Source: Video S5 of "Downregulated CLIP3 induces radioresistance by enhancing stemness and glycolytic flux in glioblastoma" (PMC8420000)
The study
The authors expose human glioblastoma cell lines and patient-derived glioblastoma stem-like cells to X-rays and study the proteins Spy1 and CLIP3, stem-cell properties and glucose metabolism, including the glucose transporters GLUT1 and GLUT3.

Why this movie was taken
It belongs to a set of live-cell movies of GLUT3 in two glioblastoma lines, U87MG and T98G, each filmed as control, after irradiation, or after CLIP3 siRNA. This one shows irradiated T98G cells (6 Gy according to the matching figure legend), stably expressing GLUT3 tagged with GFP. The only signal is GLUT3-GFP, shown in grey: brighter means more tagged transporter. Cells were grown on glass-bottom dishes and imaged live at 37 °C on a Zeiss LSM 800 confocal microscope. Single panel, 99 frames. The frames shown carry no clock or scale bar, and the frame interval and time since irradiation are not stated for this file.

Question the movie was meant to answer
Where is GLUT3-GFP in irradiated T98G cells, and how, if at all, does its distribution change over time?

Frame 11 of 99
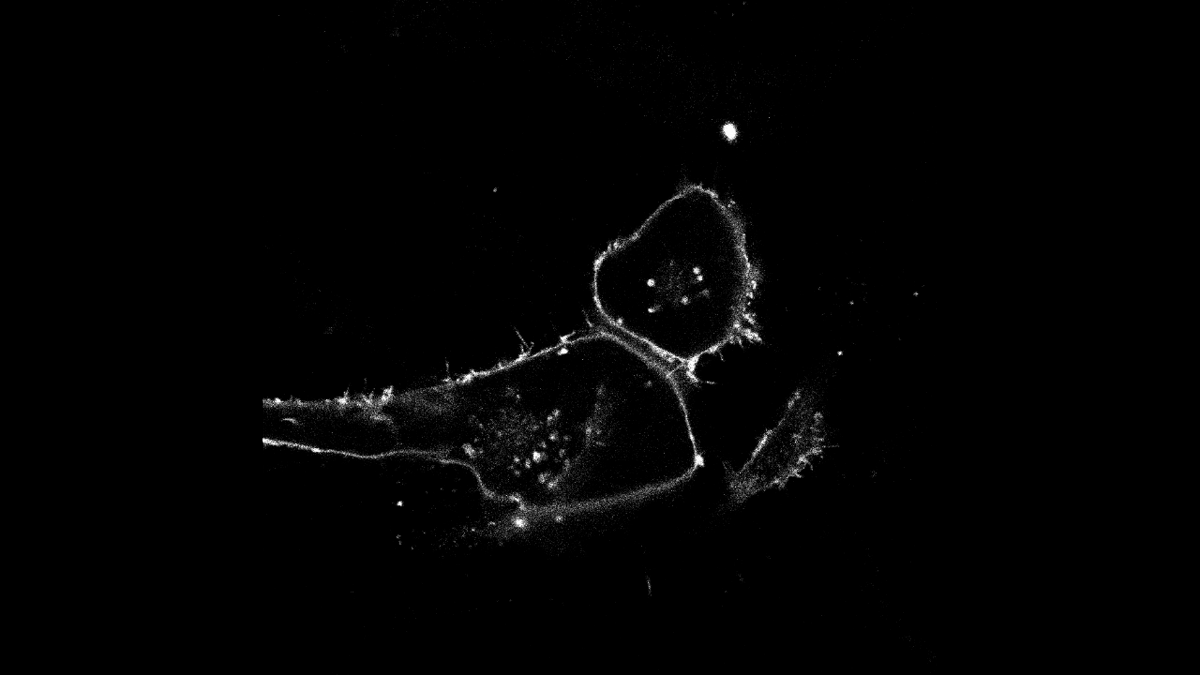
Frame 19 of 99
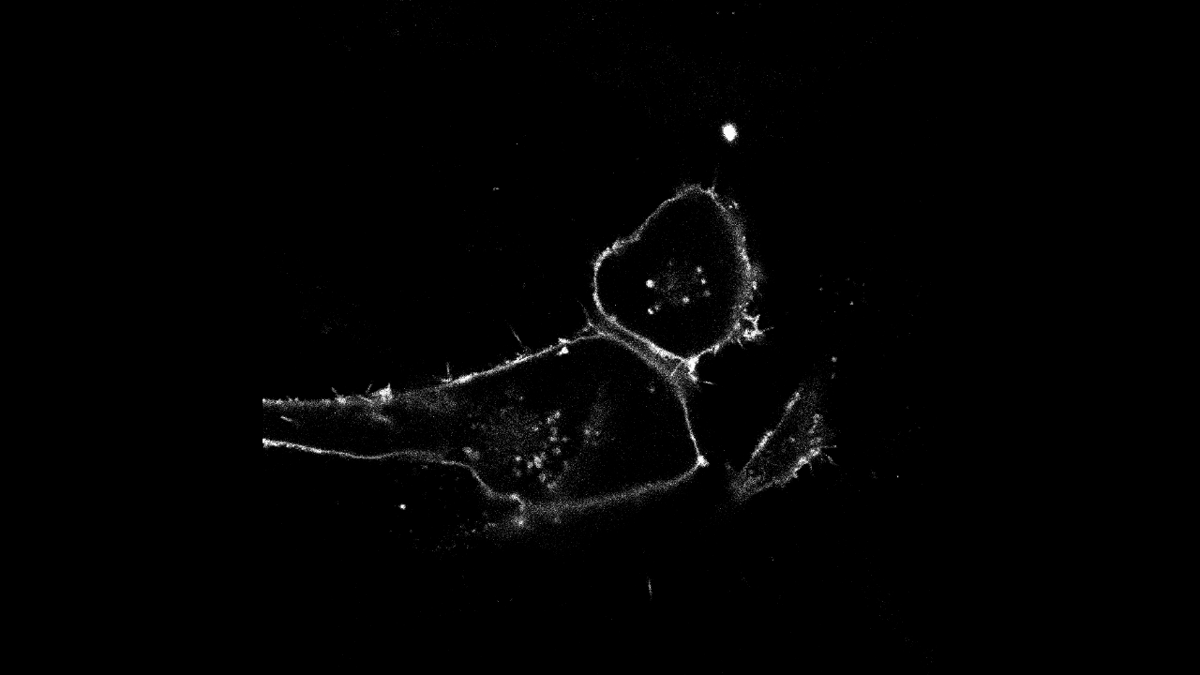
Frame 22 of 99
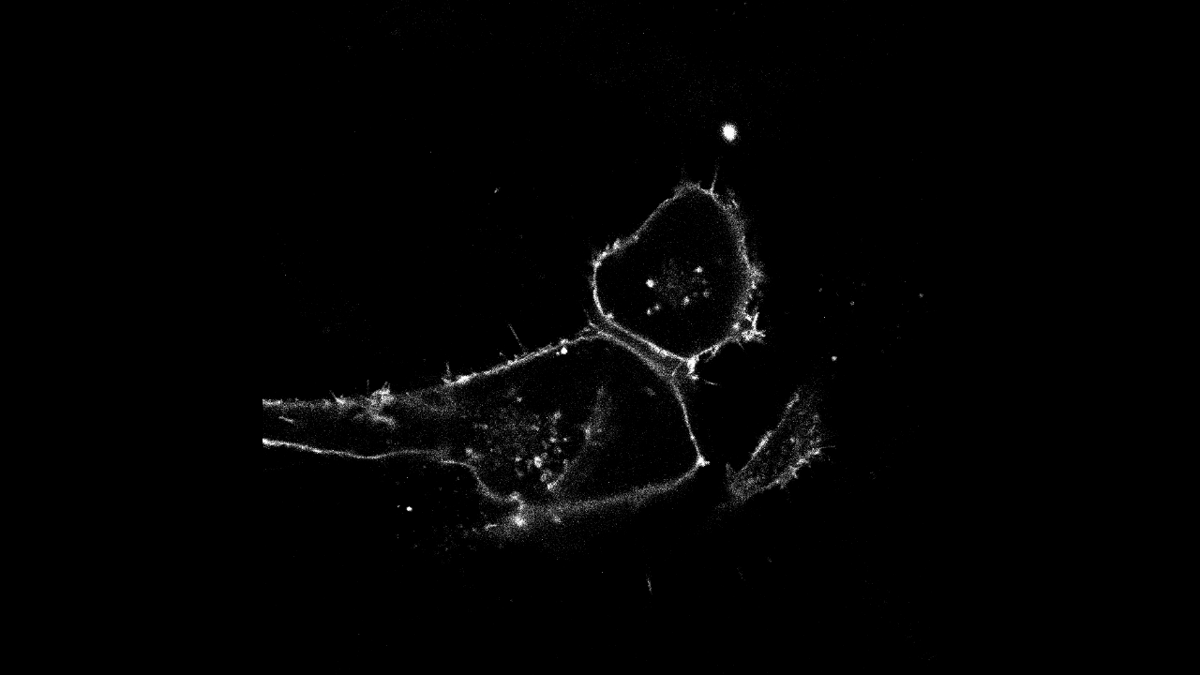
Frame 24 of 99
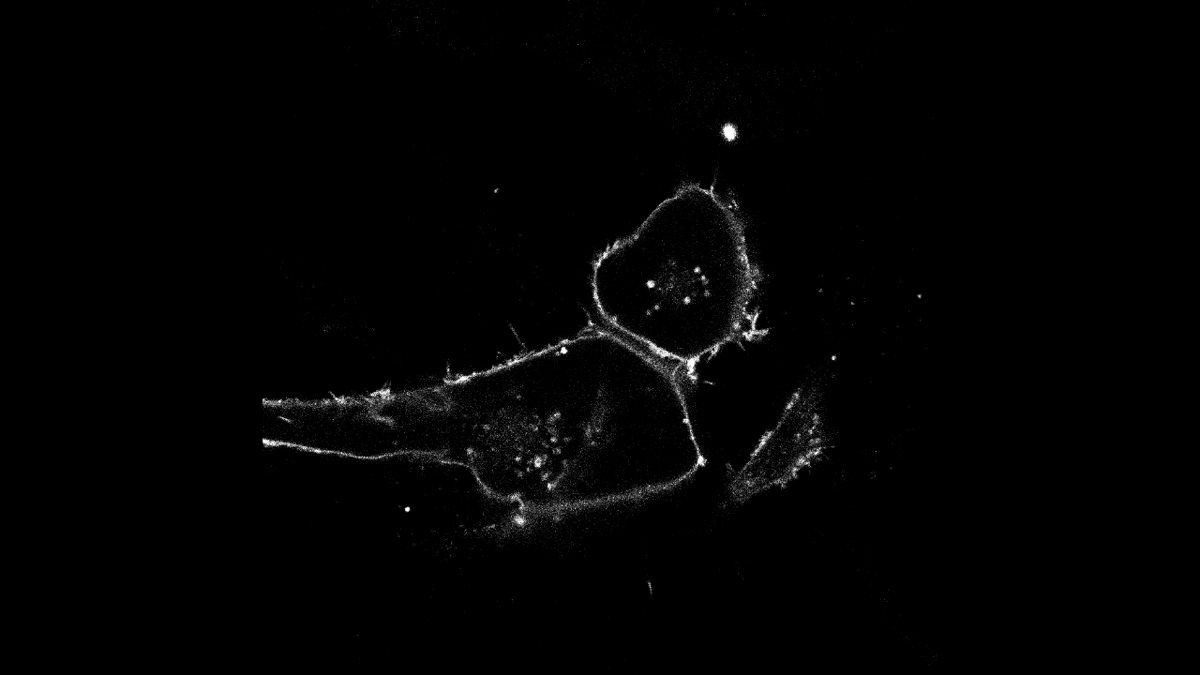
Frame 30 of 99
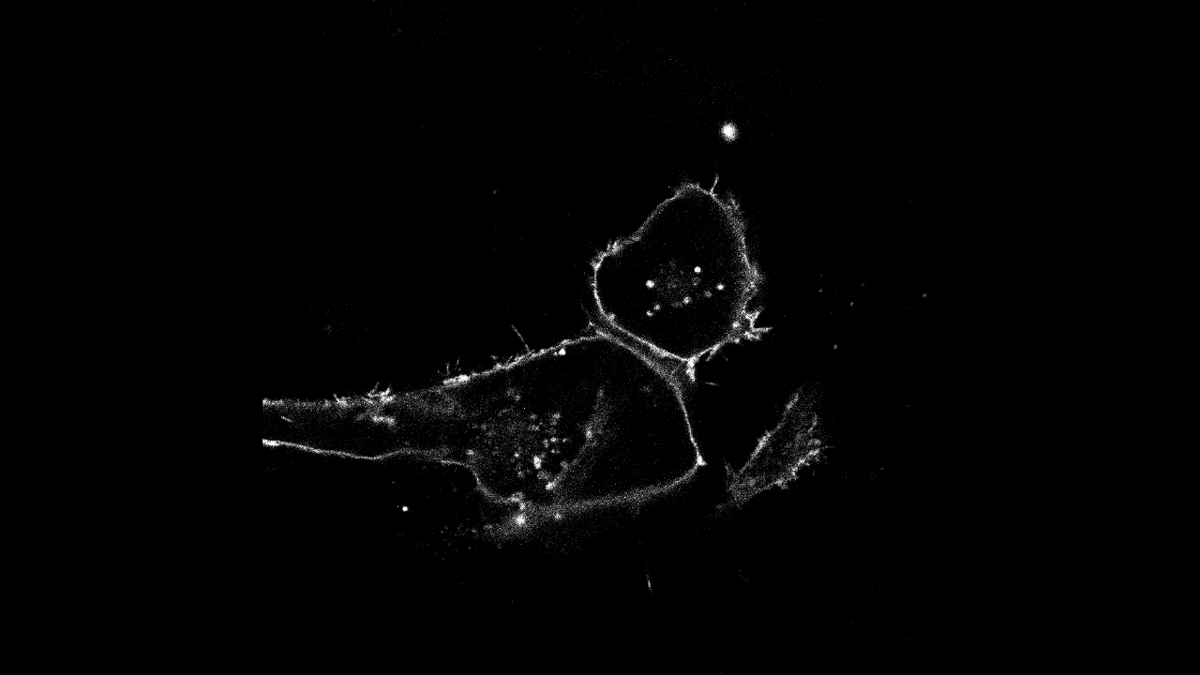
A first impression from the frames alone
A GLUT3 carrier goes to the contact membrane, stays about 30 frames, and returns without visibly unloading. Seen: a punctum leaves the chain at frame 5 and reaches the contact by about frame 9. It stays there as a compact bump, separates at frames 42-44, and is back at the chain end by about frame 51, with no local spread into the membrane. Known: in GLUT4 cells, tethering and docking are regulated steps before fusion. Inference: docking of GLUT3 carriers here may be reversible, so release without fusion could limit the surface pool. The background predicts a surface-versus-interior question, not futile docking cycles.

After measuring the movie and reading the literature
A GLUT3 compartment visits the membrane and leaves
In one movie of irradiated brain-tumour cells, a bright compartment carrying the glucose transporter GLUT3 moved to the cell edge, sat beside it for about 30 frames and returned with about 85% of its fluorescence; whether it docked or released a little cargo cannot be told.

What cannot be tested comes first. This movie has one plain GFP label, no marker for the compartment and one recording per condition. Docking, fusion and any role of radiation or CLIP3 are therefore open, and a search for the event in the five other movies is not a proper negative: by eye 0 of 5 showed it, but the automatic tracker failed on the known event.

What is seen is one complete round trip. A GLUT3-GFP punctum leaves a chain at frame 5, is within 5 px of the membrane ridge by frame 14, stays close to frame 41, separates at 42-43 and is beside the chain by 51-55. Matching Fig. 4F to the movie suggests about 3 s per frame and a close stay of about 85 s (inferred).

Did it unload? It separates with about 85% of its departure signal. It later drops to a third, but away from the membrane and together with a neighbour that never visited, which points to focus wobble. Two measurements go the other way. The 15% loss at separation is not shared by the neighbour or a steady reference punctum. The nearby membrane brightens briefly at frames 41-45; a farther arc and the field mean rise too, while a distant arc does not. Complete fusion is unlikely; partial release remains possible, at about 20%.

Two more conspicuous puncta came away from a membrane in this movie. One in the elongated cell reaches the contact at frames 64-66, is lost at 67-72 and withdraws from 73, so its identity is uncertain. One at the free edge is there at frames about 50-81, moves inward at 82-83 and then hovers. That makes 3 of 3 followed, but they were chosen by eye, in two cells.

The free-edge case bears on the source. Fig. 4F shows that cell edge, with arrows for movement toward the membrane to 200 s; the 250 and 300 s panels show a punctum inside the edge. The passages read mention no return. The arrowed object itself cannot be followed unbroken, because it fades at frames 26-28.

The nearest opened paper, on GLUT4 vesicles, separates tethering and docking from fusion. Key GLUT4 tethering papers could not be opened. What is left as new is a single measured GLUT3 visit and return: a new case of a known kind, and a caution that, in this movie, reaching the edge does not prove insertion.

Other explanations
1. Partial discharge or kiss-and-run, about 20%. For: 15% loss that the neighbour and reference do not share, and the arc rise at frames 41-45. Against: a farther arc and the whole field brighten then, and the distant control arc, though flat, is only one site.
2. Arrival fuses or leaves the plane and a different object departs, about 10%. For: it lies on a bright membrane; the elongated-cell punctum does vanish in frames 67-72. Against: a compact bump in every frame 9-42.
3. Large unloading, read from the fall to a third by frame 49: unlikely. The fall follows separation and the unvisited neighbour falls too. Focus wobble is the inferred cause; correlation with the reference (0.49) and field mean (0.56) fits but is not specific.
4. Drift or repeated frames: rejected. The reference stays at x 647-650, y 283-287; smallest inter-frame difference 1.43.
5. A radiation effect: cannot tell.

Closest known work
PMC3423385 (opened at passages) is the nearest opened: GLUT4 vesicles in adipocytes reach the periphery, then tether, dock and fuse; it cites Exo70 tethering before fusion. Same: a transporter carrier held at the membrane before fusion. Differs: GLUT4, insulin, TIRF, small vesicles; the passages read show no return.
PMC13725575 (opened at passages): GLUT4 review separating tethering, docking and fusion; no reversal in the passages read.
PMC8420000 (source, opened): same movie, only movement to the membrane.
Not opened, abstract openings only: PMC13657630 (synaptic vesicle undocking), PMC4817151 (granules near the membrane resistant to release), PMC4571095 (Rab11/exocyst tethering of recycling vesicles).
PMC2171949 and PMC2658084 (GLUT4 tethering): tried, not in the open collection, so the most relevant primary papers are unread.
Left as new: one measured GLUT3 visit-and-return. Seven title/abstract searches found no GLUT3 report.

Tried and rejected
Automatic tracking with distance to a segmented membrane: one run gave no output; later ones missed or split the known trip, so no rates. Seeded tracks of the two other puncta broke at fast steps; the right-edge track was redone but is unreliable after about frame 82. Signal of the elongated-cell punctum after its return was not measured. Right-edge disc sums include membrane background, so they do not test unloading. The large fall to a third as unloading: rejected on the neighbour's parallel fall. Possible trips in Video S3 were too dense to follow.

